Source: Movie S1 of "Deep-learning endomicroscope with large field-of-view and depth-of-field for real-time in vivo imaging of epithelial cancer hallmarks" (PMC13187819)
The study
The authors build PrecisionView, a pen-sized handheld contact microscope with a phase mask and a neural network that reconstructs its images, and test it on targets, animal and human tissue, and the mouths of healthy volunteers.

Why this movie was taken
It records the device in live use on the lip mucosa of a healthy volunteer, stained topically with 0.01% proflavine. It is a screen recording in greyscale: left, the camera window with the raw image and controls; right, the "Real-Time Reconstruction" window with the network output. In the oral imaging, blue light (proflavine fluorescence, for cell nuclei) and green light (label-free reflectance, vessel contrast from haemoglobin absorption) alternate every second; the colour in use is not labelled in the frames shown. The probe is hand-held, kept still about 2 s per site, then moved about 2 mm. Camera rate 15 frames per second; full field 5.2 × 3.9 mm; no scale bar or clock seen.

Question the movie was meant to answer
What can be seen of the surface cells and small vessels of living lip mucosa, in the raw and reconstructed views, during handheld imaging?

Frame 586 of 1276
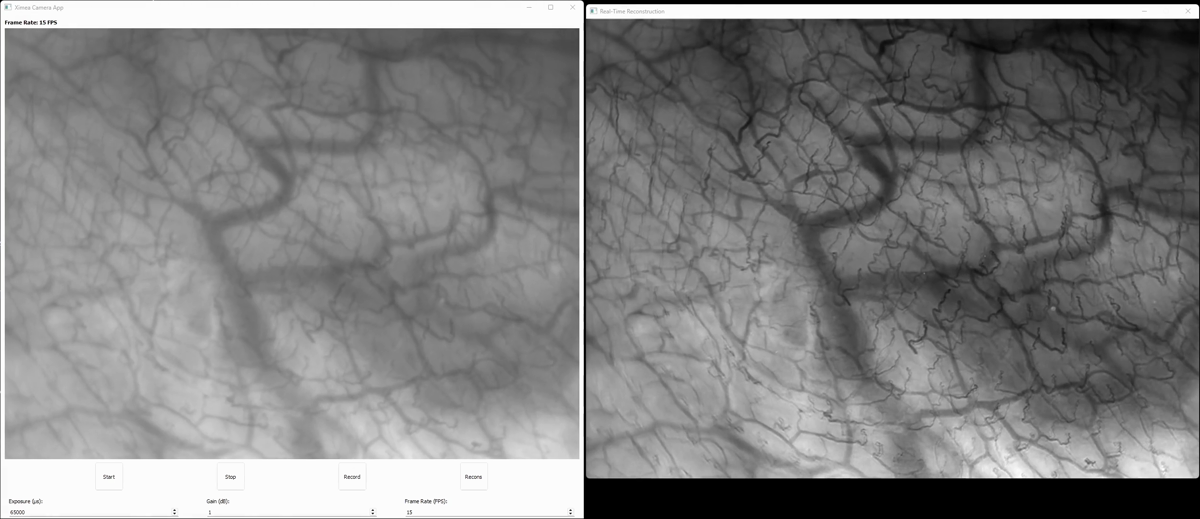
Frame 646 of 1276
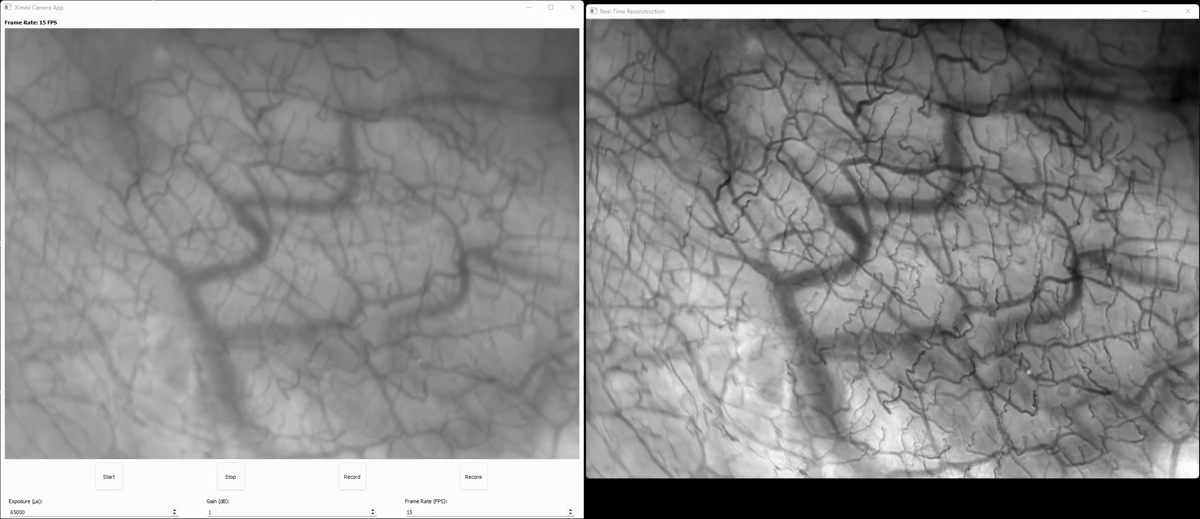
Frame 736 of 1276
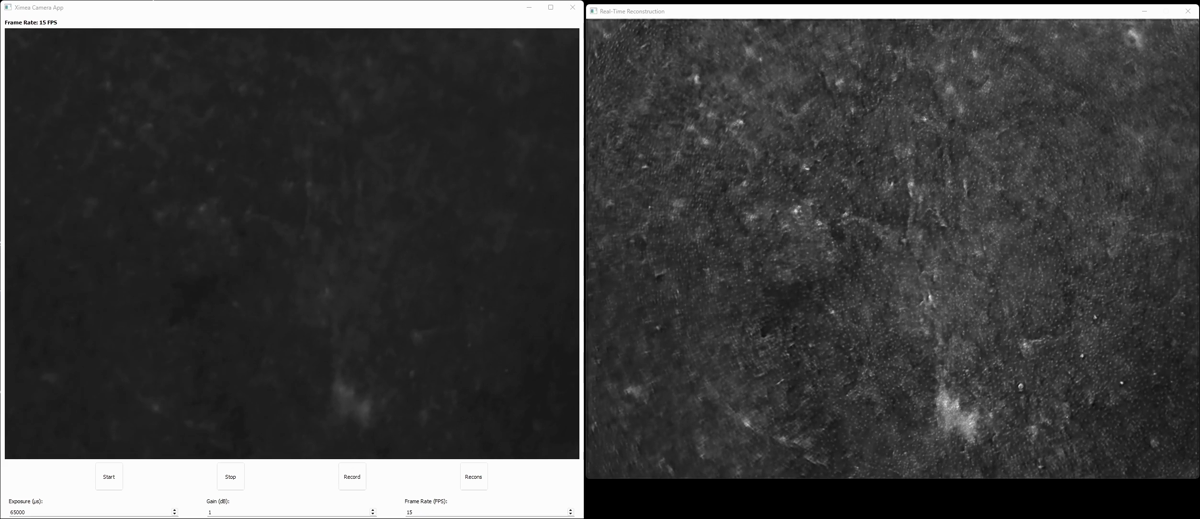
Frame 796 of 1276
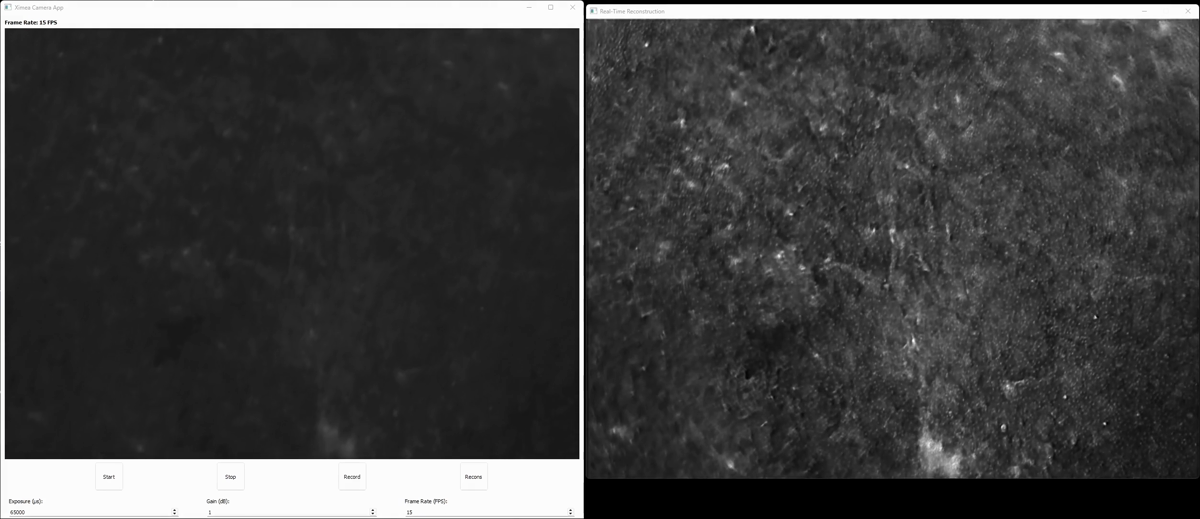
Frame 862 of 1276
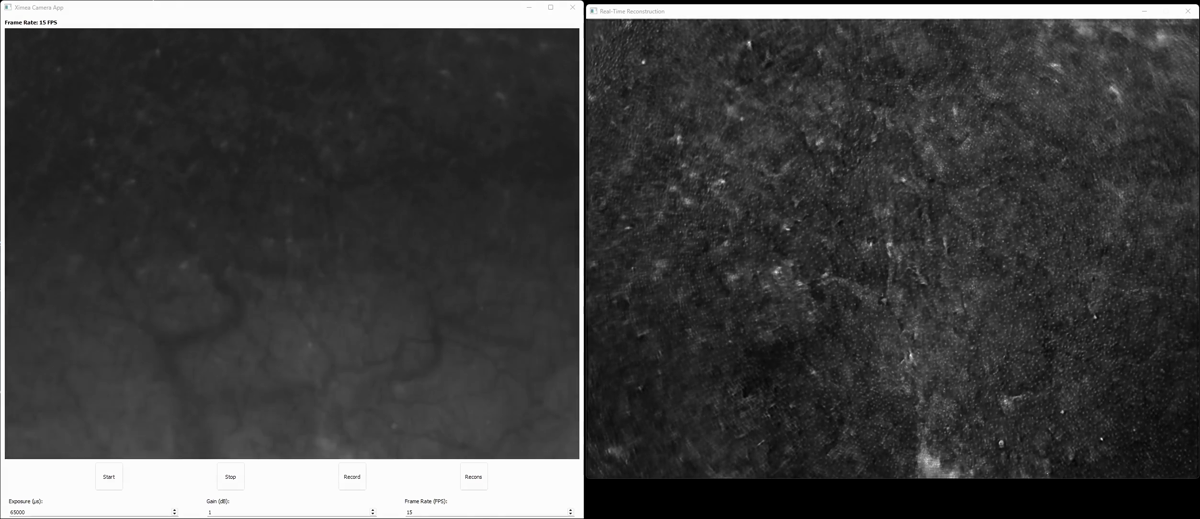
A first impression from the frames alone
Epithelial sheet and vascular bed slide by different amounts. Seen (tracking in notes 17 and 20): nuclei and surface patches move as one sheet, while vessels end about 0.13 mm farther sideways than the strands above them. The darkest gap between the strands stays over the vein as the strands shift. Established: lamina propria is loose, elastic connective tissue. Inference: shear is spread through the thin layer between surface and veins, so a handheld two-colour recording could report mucosal compliance, which stiffening disease might alter. A change in probe tilt could mimic it as parallax between depths.

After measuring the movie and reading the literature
Lip surface holds still while vessels shift beneath
In a handheld recording of one living lip, surface cells sometimes stayed fixed to the microscope window while the vessels just beneath moved by about 6 to 60 micrometres, and over the later half of the movie the vessels ended about 0.13 mm farther sideways than the cells above them.

The decisive tests, a rigid phantom with known tilt and OCT during a slide, cannot be run on these movies. So the relative motion is shown, and its cause is inferred.

The lip lining is an epithelium on loose connective tissue that carries small vessels. The movie alternates fluorescence (surface cells) and reflectance (vessels). The first reader reported that vessels ended about 0.13 mm farther sideways than the surface. In 11 of 18 grid points followed to the end in both channels the excess was 9 to 19 px, mean about 0.13 mm, with the same sign in all 11. Tracking forward and back closed within 2.4 px in 4 of 4 points. The surface is not one rigid sheet, and the offset is smaller at the right.

I then looked for windows in which the surface was unchanged before and after a reflectance burst. Vessels moved 2 px or more in 4 of 12 such windows: 1 of 5 here, 2 of 6 in the second lip movie, and the only one in the tongue movie. The largest is about 61 µm at frames 379 to 421. Many windows show only small motion. The ventral tongue and excised cervix movies had no still window.

The two colours are not simultaneous, so lag was the main worry. However, fluorescence frames carry a broad dark imprint of the vessels that travels with them. Across frames 379 to 421 it moved about (-5, 8 to 9) px while fine surface detail moved under 1 px; the 3 smaller windows tested agree in main direction. This removes simple lag and supports, field-wide, the remark that dark gaps stay over veins. Against a perfectly fixed surface, the raw panel gives 1.6 px of surface motion in the largest window.

The best reading is that the epithelium sticks to the window while the vessel bed shears beneath. Coarse structure moved more than fine in 11 of 12 windows, but coarse is only presumed deeper. Tilt parallax remains the chief rival: the angles required, about 17 degrees or more, look too large, but tilt was not recorded. That most of the net offset lies across the slide is not explained by simple drag. Compliance and disease readouts are untested.

The paper mentions minor misregistration from rapid motion and hand-selects well-registered pairs. Its Figs 1, 5 and S1 plot no layer shift. Sticking and slipping of fingertip skin under a plate is known (PMC12677895). What remains new is a lip, and one tongue, example with surface against vessels: still cells do not guarantee register.

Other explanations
1. Tilt parallax between depths (about 20%). For: it also gives depth-graded, fairly uniform shifts; illumination changes through the movie; most net offset is not along the slide. Against (inference): with vessels 50 to 200 µm deep, 60 µm needs at least about 17 degrees and 130 µm about 33 degrees, and tissue flat on the window turns with it. Not excluded by measurement.

2. Time lag between the alternating colours (under 3%). It explains spikes during motion (for example frame 622). Against: the vessel imprint moved relative to fine surface detail within the same fluorescence frames.

3. Tracking drift (under 3%): forward-backward closure is 2.4 px or less in 4 of 4 points, and single-burst matches need no chain.

4. Network or static pattern artefact (under 3%): zero-shift correlation is about zero after slips. The raw panel also shows relative motion, although its largest window has 1.6 px of surface motion.

5. Focus or magnification change: would be radial; the spread is 0.5 to 0.8 px about a 7 px shift.

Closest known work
PMC12677895 (opened): OCT of fingertip ridges under a sliding flat plate. Same: skin sticks to a transparent plate and then slips, with sub-surface deformation tracked. It found little horizontal shear in the outer layers and suggested deeper tissue may carry it. Left as new here: wet lip (and one tongue case), hand-held contact, surface against vessel bed seen en face.
PMC13187819 (source, opened): same recordings; only a general remark on misregistration.
PMC5589933 and PMC13143436 (search listings only, not opened): mosaicking of living tissue, and optical palpation; the openings shown do not report epithelium-vessel shear.
Ten title-and-abstract searches found no direct match; this is not proof of absence.

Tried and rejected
Net offset alone as proof: not enough, so still windows and the vessel imprint were added. Depth-magnification: ratios about 1.2 in x but 1.02 in y. Static pattern or shading: rejected. S4 and S5 as controls: no still windows; in one quiet S5 window surface (-1.2, -2.0) and vessels (-1.0, -1.9) moved alike, but others differ and the intervals are unequal, so it is not a control. Failed runs: a check (missing library) and a check (no output); the two tests in a check were rerun as checks. My earlier draft said the dark gap was not confirmed and counted two unequal-time windows; both are corrected here.

